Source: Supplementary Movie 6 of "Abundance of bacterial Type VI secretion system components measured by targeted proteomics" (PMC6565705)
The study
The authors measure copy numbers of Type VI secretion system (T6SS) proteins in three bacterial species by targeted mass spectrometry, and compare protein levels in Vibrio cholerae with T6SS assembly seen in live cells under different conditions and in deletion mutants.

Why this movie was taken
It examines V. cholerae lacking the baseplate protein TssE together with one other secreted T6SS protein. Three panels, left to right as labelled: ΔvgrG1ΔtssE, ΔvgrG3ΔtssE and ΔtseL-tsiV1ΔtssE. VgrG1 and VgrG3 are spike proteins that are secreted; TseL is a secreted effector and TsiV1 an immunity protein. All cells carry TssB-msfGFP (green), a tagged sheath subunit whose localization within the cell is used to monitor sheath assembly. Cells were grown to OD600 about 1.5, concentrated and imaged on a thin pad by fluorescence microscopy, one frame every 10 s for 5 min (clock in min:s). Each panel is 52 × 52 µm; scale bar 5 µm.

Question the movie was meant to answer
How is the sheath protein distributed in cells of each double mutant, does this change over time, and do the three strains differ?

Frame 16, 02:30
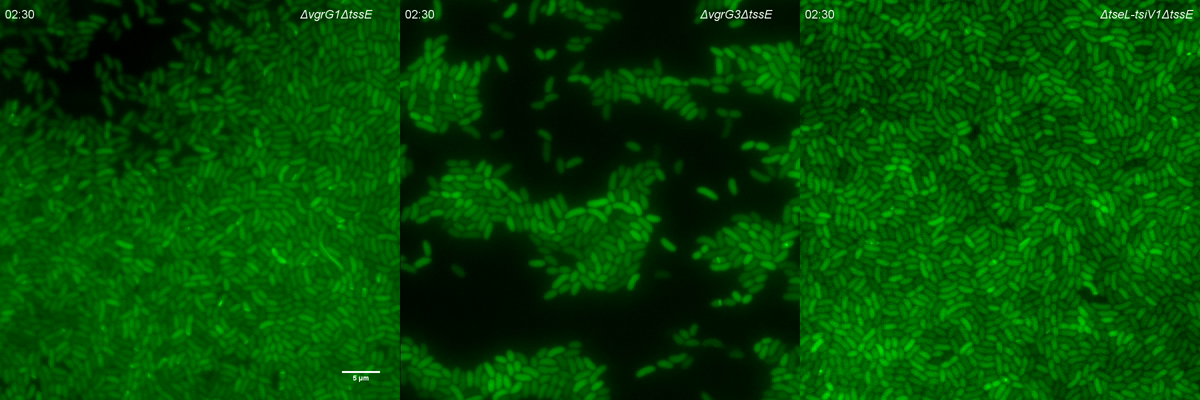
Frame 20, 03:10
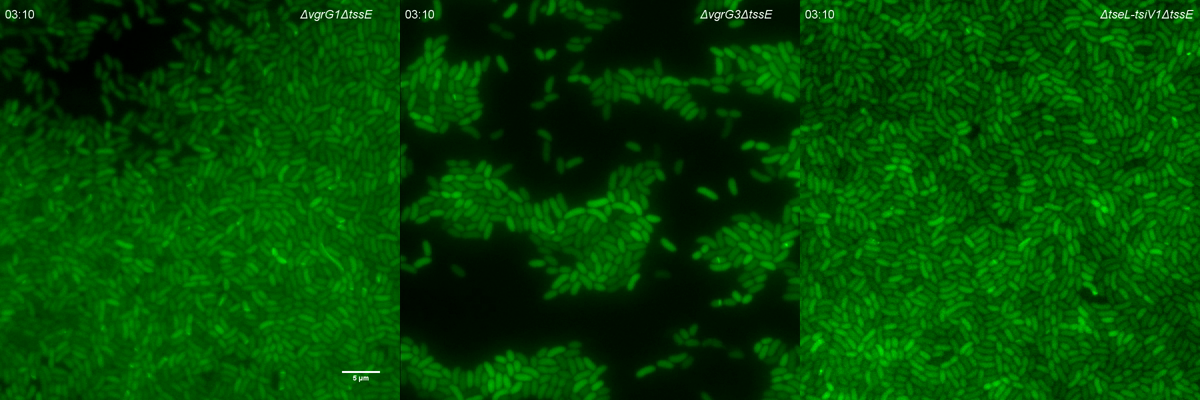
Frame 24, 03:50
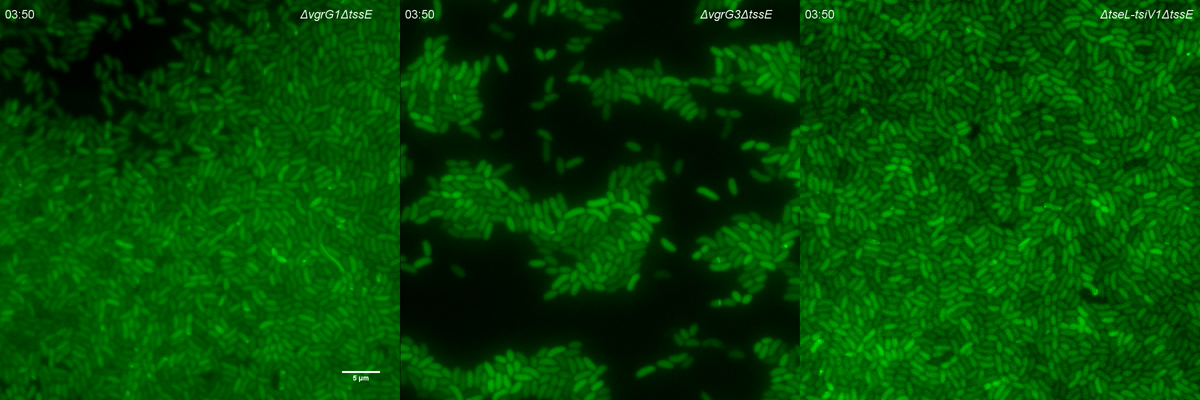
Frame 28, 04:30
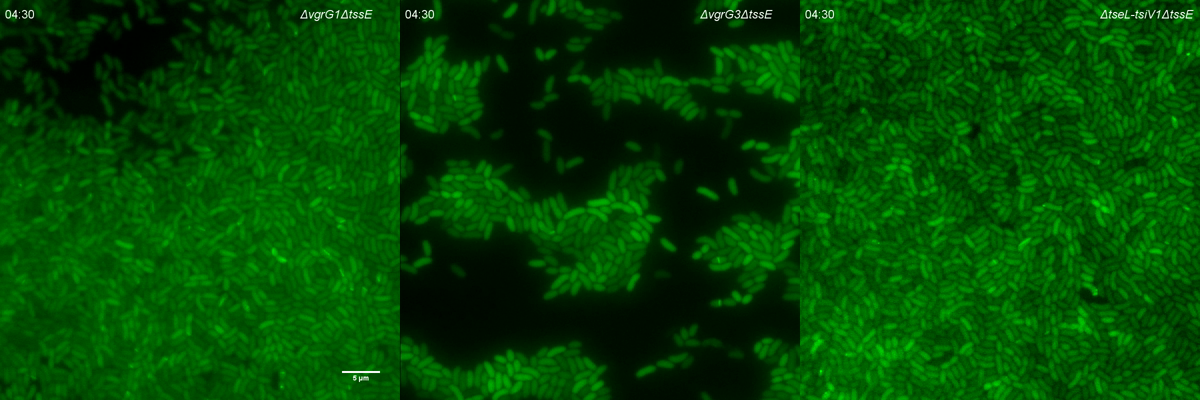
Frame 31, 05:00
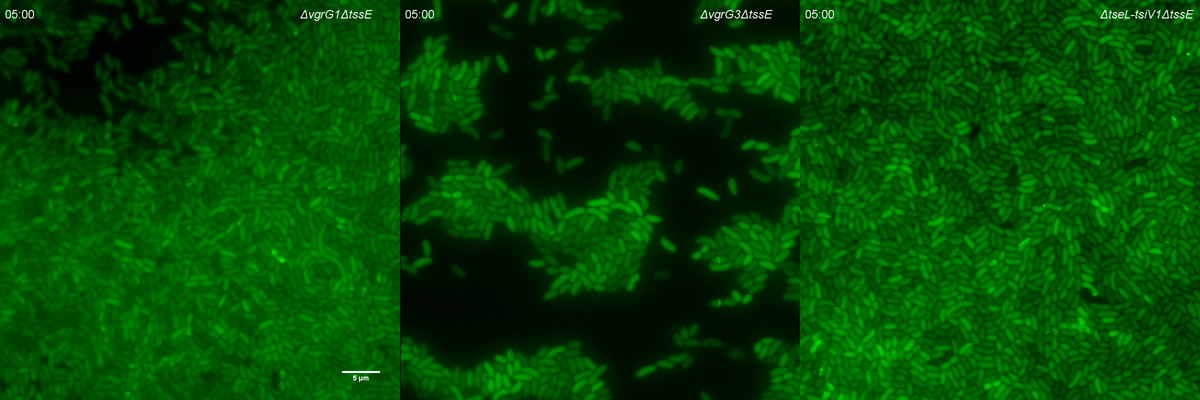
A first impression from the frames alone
One long sheath is replaced within 10 s by two contracted pieces near its two former ends. Seen: a rod of about 4.6 µm at 04:10 is replaced by 04:20 by two thicker, brighter pieces of about 1.7 and 1.0 µm, near where its ends lay. Both shrink together and are gone by 04:50. Known: a sheath normally contracts toward one baseplate, to about half its length. Inference: either one sheath was held at both ends and tore, or two end-to-end sheaths fired within the same 10 s. A tear would mean the distal end was held firmly, for example by a cap or by jamming against the envelope. Two sheaths firing together would suggest mechanical coupling. The compact spot that became distinct near the cell's other end at 00:10 could be the start of a second sheath. The mostly one-ended growth favours a single sheath. The frames do not decide between these.

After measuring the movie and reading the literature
A long bacterial harpoon contracts as two pieces
In one unusually long mutant cholera bacterium, a very long spring-loaded secretion sheath was replaced within ten seconds by two contracted pieces near its two ends, which looks like the split firing described in E. coli but reported absent from cholera bacteria; whether it was one sheath or two is not settled.

The type VI secretion system is a harpoon: a sheath grows across the cell and then contracts, normally toward the baseplate where it began. One event, in one filamentous ΔvgrG1ΔtssE cell, looks different. Its cause is untested: the movie has no marker for either sheath end, samples every 10 s, and offers no second event.

Seen: a bright rod grew along the cell, was near full length by about 00:50 and stayed extended for about 200 s. At 04:10 it was one object 4.2 µm long. At 04:20 it was gone, leaving two brighter pieces of 1.38 and 0.93 µm near its former ends. Together they make 55% of the original length, as full contraction predicts; a published V. cholerae sheath shortened from 3.29 to about 1.6-1.7 µm. The region is unsaturated and neighbours did not change. The first reader needs correcting: the pieces are not measurably thicker, the lower vanishes first, and it lies partly beyond the old rod end.

One sheath or two? For over two minutes before the event the averaged profile shows no seam or dip; one nucleus is visible; the early spot proposed as a second start had gone by 01:30; and no septum is visible. I favour one sheath rupturing about two-thirds along (about 0.55). Against this: the lower end also advanced early, the low mid-rod maximum could hide a short overlap, integrated signal rose 22%, and the pieces shifted relative to the old ends, so firm holding of both ends is not shown. Two abutting sheaths firing in the same interval remain possible (about 0.30).

In the other ΔtssE-derived panels scanned the detector gave three further split hits, all dismissed by eye, so 0 of 3 other movies repeat it; but no other verified rod of this length was seen firing, so repetition is essentially untested.

The source paper counts sheaths and does not mention this event in the passages read; Fig. 5 and Supplementary Fig. 6 show only stills. The event type is known: in enteroaggregative E. coli, 16.6% of 593 contractions split toward both ends. The same study says such contractions are absent from V. cholerae and links this to a missing TssA extension. Yet V. cholerae TagA localizes to distal ends, and long axial sheaths occur without it. What is left as new is a single candidate exception, n = 1, in a mutant filament; it says nothing yet about wild-type cells.

Test: sub-second imaging of sheath, baseplate and TagA in filamented ΔtssE cells.

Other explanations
1. Two end-to-end sheaths fired in the same 10 s (about 0.30). For: fits the 55% total length and the positions; a joint or short overlap below the diffraction limit would be invisible or look like the low mid-rod maximum; the lower end also advanced early. Against: no resolved seam; one visible nucleus; the candidate second spot was gone by 01:30 and lay outside the rod; two independent firings would have to coincide after about 200 s.
2. One sheath contracted normally, then the product broke or was cut within 10 s (about 0.10). For: interval unsampled. Against: pieces lie about 2 µm apart near opposite old ends, nothing bridging.
3. Two overlapping or joined cells, each with a sheath (about 0.04). For: crowded pad; the lower piece sits where a dark gap was. Against: one continuous body with a flat axial profile in frames 30-31.
4. Focus, compression or display artefact (about 0.01). Against: unsaturated, neighbours unchanged, both pieces persist for two frames.

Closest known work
NEAREST: PMC6450956 (opened), Szwedziak & Pilhofer 2019. Same: a sheath splits into two fragments contracting simultaneously to proximal and distal ends, 16.6% of 593 EAEC events, explained by attachment of both ends (TssA1/TagA). Differs: EAEC, 3 s intervals; non-canonical contractions stated ABSENT from V. cholerae 2740-80. Left as new: one candidate event in a V. cholerae ΔvgrG1ΔtssE filament.
PMC6745524 (opened): V. cholerae TagA is at the distal end; ΔtagA sheaths grow long, bend and detach, and detached sheaths reach cell length before contracting. Differs: no two-way split in the passages read.
PMC7545191 (opened): long pole-to-pole sheaths in V. cholerae baseplate/membrane-complex mutants with non-contractile sheath, including ΔtssE. Differs: non-contractile.
PMC5511345 (opened): long contracting sheaths in V. cholerae spheroplasts, to about half length.
PMC7896307 (opened): reviews that sheaths without TagA often break or float.

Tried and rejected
A first event detector normalised by the frame median gave false events in panels with dark backgrounds and was replaced by a band-pass detector that recovers the known split and gives zero in the OD 1.5 ΔvasXΔtssE negative. Three other split hits were rejected on viewing. The list of long ridge objects in a check was not used as a count of sheaths, because narrow cells also pass it. The early spot as seed of a second sheath was rejected. Straightening of the cell was not claimed, because the traced midline follows the rod rather than the cell body. WT and ΔvasX panels were too crowded for the detector.

